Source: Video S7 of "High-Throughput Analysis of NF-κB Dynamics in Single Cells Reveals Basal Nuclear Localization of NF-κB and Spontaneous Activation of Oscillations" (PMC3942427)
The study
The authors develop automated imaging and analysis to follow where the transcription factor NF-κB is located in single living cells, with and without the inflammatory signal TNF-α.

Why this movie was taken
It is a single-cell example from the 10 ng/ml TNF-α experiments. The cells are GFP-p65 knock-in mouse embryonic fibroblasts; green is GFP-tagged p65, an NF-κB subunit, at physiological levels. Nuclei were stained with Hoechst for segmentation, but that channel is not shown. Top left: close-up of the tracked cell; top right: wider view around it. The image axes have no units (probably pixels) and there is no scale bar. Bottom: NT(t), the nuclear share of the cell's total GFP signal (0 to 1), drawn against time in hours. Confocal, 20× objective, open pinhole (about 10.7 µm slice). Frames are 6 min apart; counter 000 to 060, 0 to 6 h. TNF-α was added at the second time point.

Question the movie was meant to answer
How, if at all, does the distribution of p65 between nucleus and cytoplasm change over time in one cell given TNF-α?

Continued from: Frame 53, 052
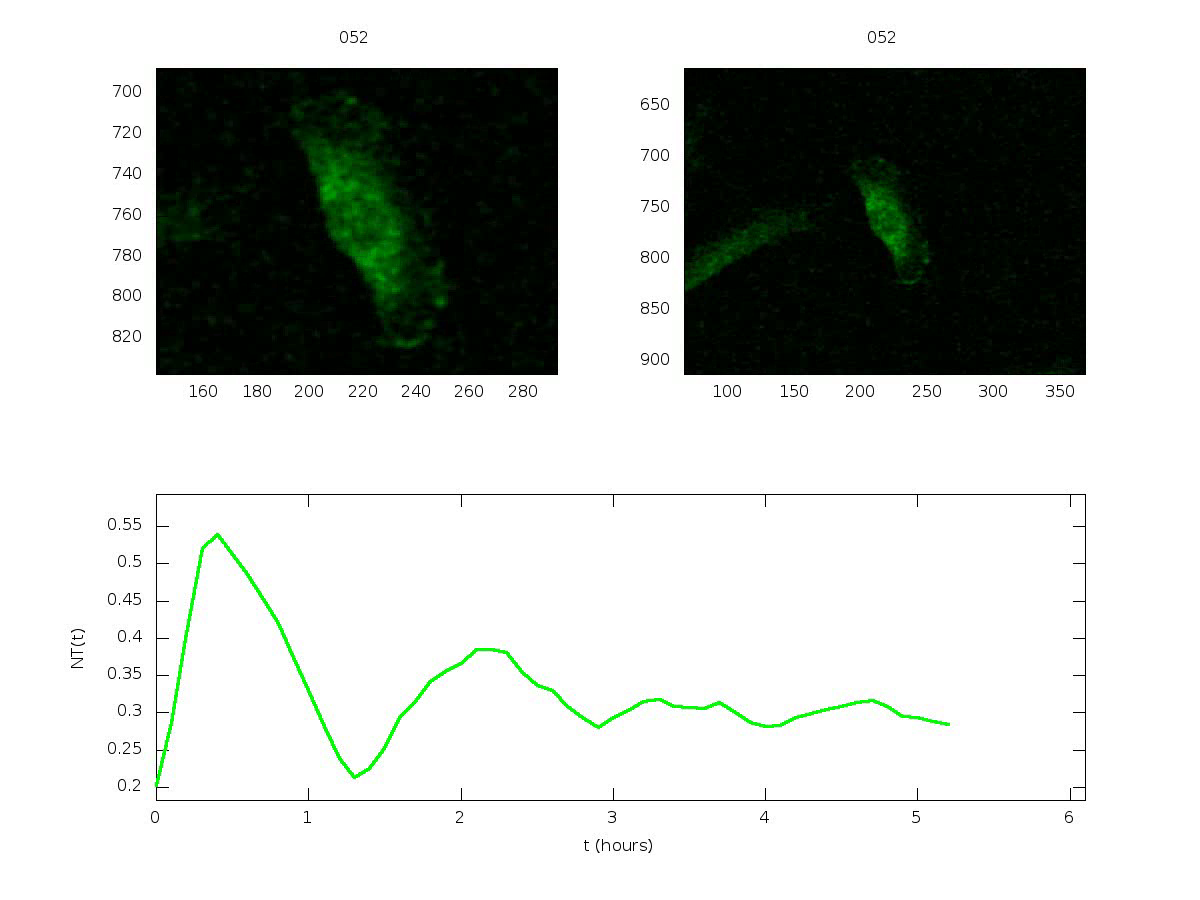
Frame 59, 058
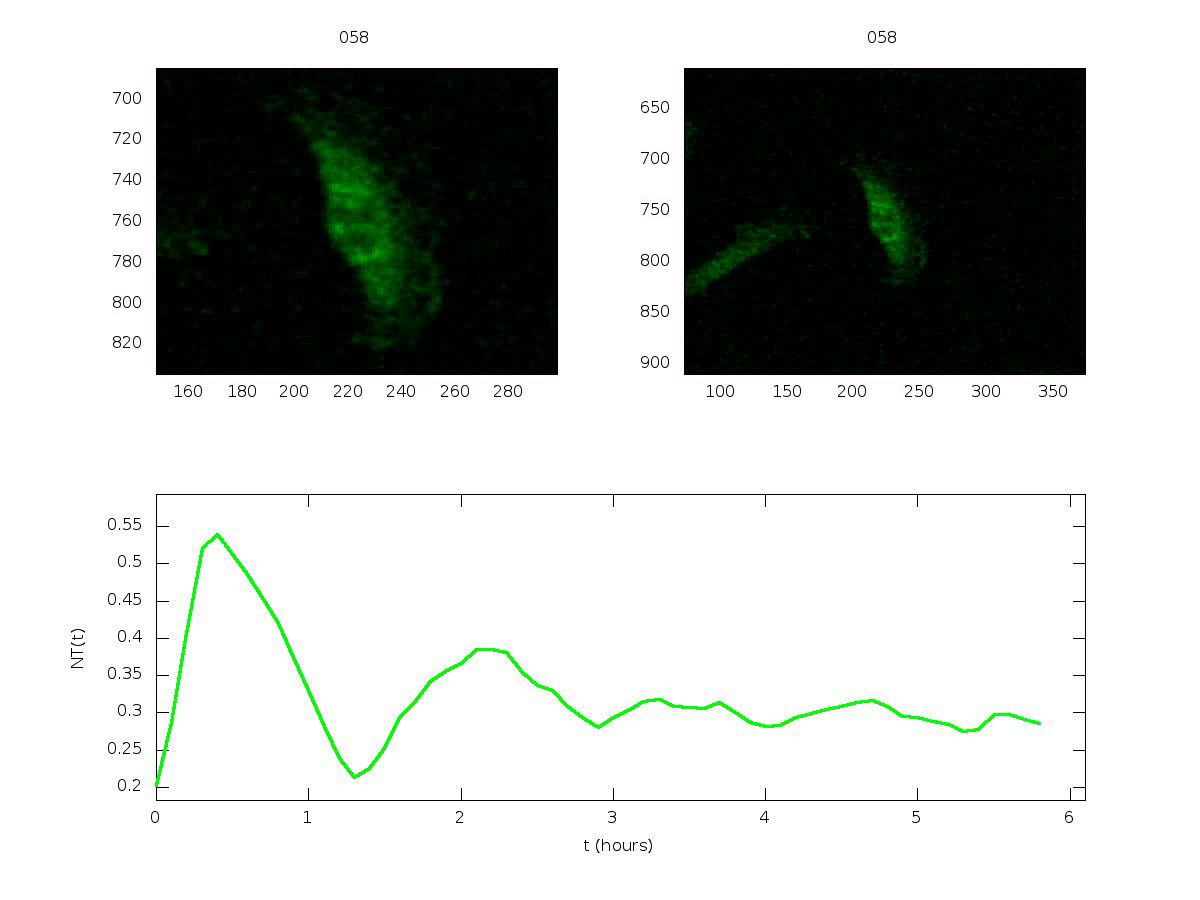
The fibroblast keeps p65 import and export close to balance, with the nuclear share staying between about 0.27 and 0.30. The share bottoms out near 0.274 at clock 053, 312 min after TNF-α, rises to about 0.298 at 055–056, then eases to 0.286 by 058. At 058, brighter p65 partly encloses dimmer patches in the cell's centre, so the likely nucleus is no richer in p65 than its surroundings.

Nearly all the rise comes in one step, 054 to 055, as the cell reshapes: its body narrows while a thin lamella spreads along one flank. Changed cell overlap or segmentation could therefore explain it as well as import could. This peak follows the last by only about 50 min, weakening my suggestion of sustained small cycles in favour of irregular fluctuation.

The share has stayed above 0.2 for about three hours since the second export. Persistent weak IKK activity, matched by IκBα resynthesis, probably keeps some p65 shuttling, though the altered cell shape makes the starting value an imperfect reference.

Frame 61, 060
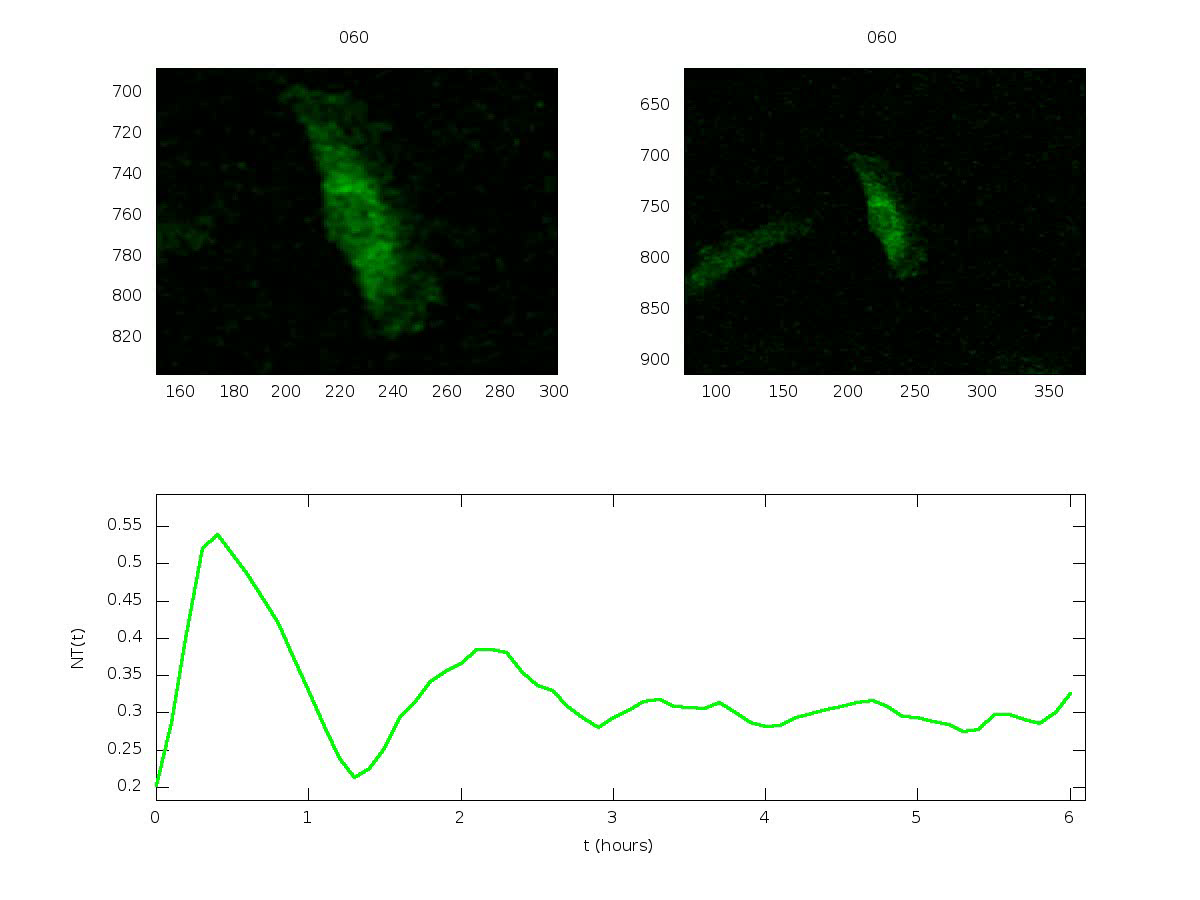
The fibroblast shows no convincing new p65 entry as the movie ends, although the nuclear share rises. It goes from about 0.286 to 0.30 and then 0.326 at clock 060, 354 min after TNF-α, slightly above every small peak since the second export. If real, IKK-driven IκBα loss has probably again briefly outpaced resynthesis.

The images agree only in part. At 059 the likely nucleus is mottled and briefly about a fifth brighter than the cytoplasm beside it. At 060, when the share is highest, it is again a dim oval with brighter p65 around it, no richer than its surroundings. The flank lamella also shrinks over these frames, and losing its cytoplasmic p65 from the total would raise the share. With no later frame, a renewed pulse cannot be told from the irregular fluctuation seen since the second export.

Overall, this cell answers TNF-α with one strong p65 pulse, a weaker second one, then small fluctuations around 0.3. That fits delayed negative feedback through IκBα, although neither IκBα nor IKK was imaged.

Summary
The fibroblast keeps p65 in its cytoplasm until TNF-α arrives, then moves it into and out of the nucleus in weakening rounds. At clock 000, p65 rings a dim nucleus and the nuclear share is about 0.2. After addition at 001, the nucleus fills within 6–12 min and the share peaks at 0.54 by 18 min (004). Export restores the dark nucleus by 72 min (013, 0.21). A slower second entry peaks near 0.385 at about two hours (021–022), then recedes to 0.28 by 168 min (029). Afterwards the share fluctuates between about 0.27 and 0.32, ending at 0.326. The neighbour shares the first pulse, but its second entry comes later, with a bright nucleus at about 027–035.

In other work, TNF-α activates IKK, which triggers IκBα destruction and frees p65; p65 then induces new IκBα, which returns it to the cytoplasm, and A20, which damps IKK. The delayed reversal and weaker second round fit this loop, but its other components were not imaged.

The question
P65 moves from mostly cytoplasmic to about half nuclear, returns almost fully, re-enters more weakly, then stays at an intermediate share with small irregular changes. The movie answers this clearly for the first pulse, where images and measurement agree: dark nucleus at 000, bright nucleus at 003–004, nearly matching compartments at 010–011, dark nucleus again at 013–014. It also supports the second, when the nucleus becomes 20–40% brighter than the cytoplasm beside it (018–022) and then evens out by 025–029. After 029 the nucleus stays about as bright as its surroundings and its appearance barely follows NT(t), so small cycles cannot be separated from shape, focus or segmentation effects.

This movie has no untreated control. In another movie of the study, an unstimulated cell's share wobbles between about 0.12 and 0.20 for six hours with a dark nucleus, so the first two pulses here stand well above that variation and the later changes do not. That cell later moves p65 into its nucleus spontaneously, so entry can occur without added TNF-α; the simultaneous first entry in two cells makes TNF-α the likely cause here. The 0.20 to 0.29 step ending at addition is not matched by any visible filling of the nucleus. One tracked cell cannot show how typical this response is.

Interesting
1. The first export speeds up relative to the p65 remaining, from roughly 5% to 15% of the nuclear share lost per frame. Accumulating IκBα could explain this. I am moderately confident in the acceleration, less in the cause. Blocking translation after the peak, or imaging tagged IκBα alongside p65, would test it.

2. The second entry is slower although a similar fraction of p65 lies outside, and the later share stays above 0.2. Residual IκBα and damped IKK could limit entry while weak signalling maintains shuttling. The slower entry is fairly secure; the raised baseline is less so. Compare A20-deficient cells, TNF-α washout and refreshed TNF-α, measuring nuclear concentration too.

3. Two cells that enter together fall out of step: the neighbour's nucleus is brightest when this cell reaches its second trough. Other work on these knock-in cells also finds asynchrony after the first peak and damped oscillations with a commonest period near 90 min (PMC4798970). The mismatch is clear; whether different IκBα or A20 levels cause it is a guess. Tracking many cells with IκBα and A20 reporters would test it.

4. The cell becomes a spindle by 18 min and later spreads lamellae during several small falls. TNF-α could promote remodelling, or shape could bias NT(t). The shape changes are clear; any link is speculative. Untreated cells, a p65-independent volume marker and three-dimensional imaging would separate these.

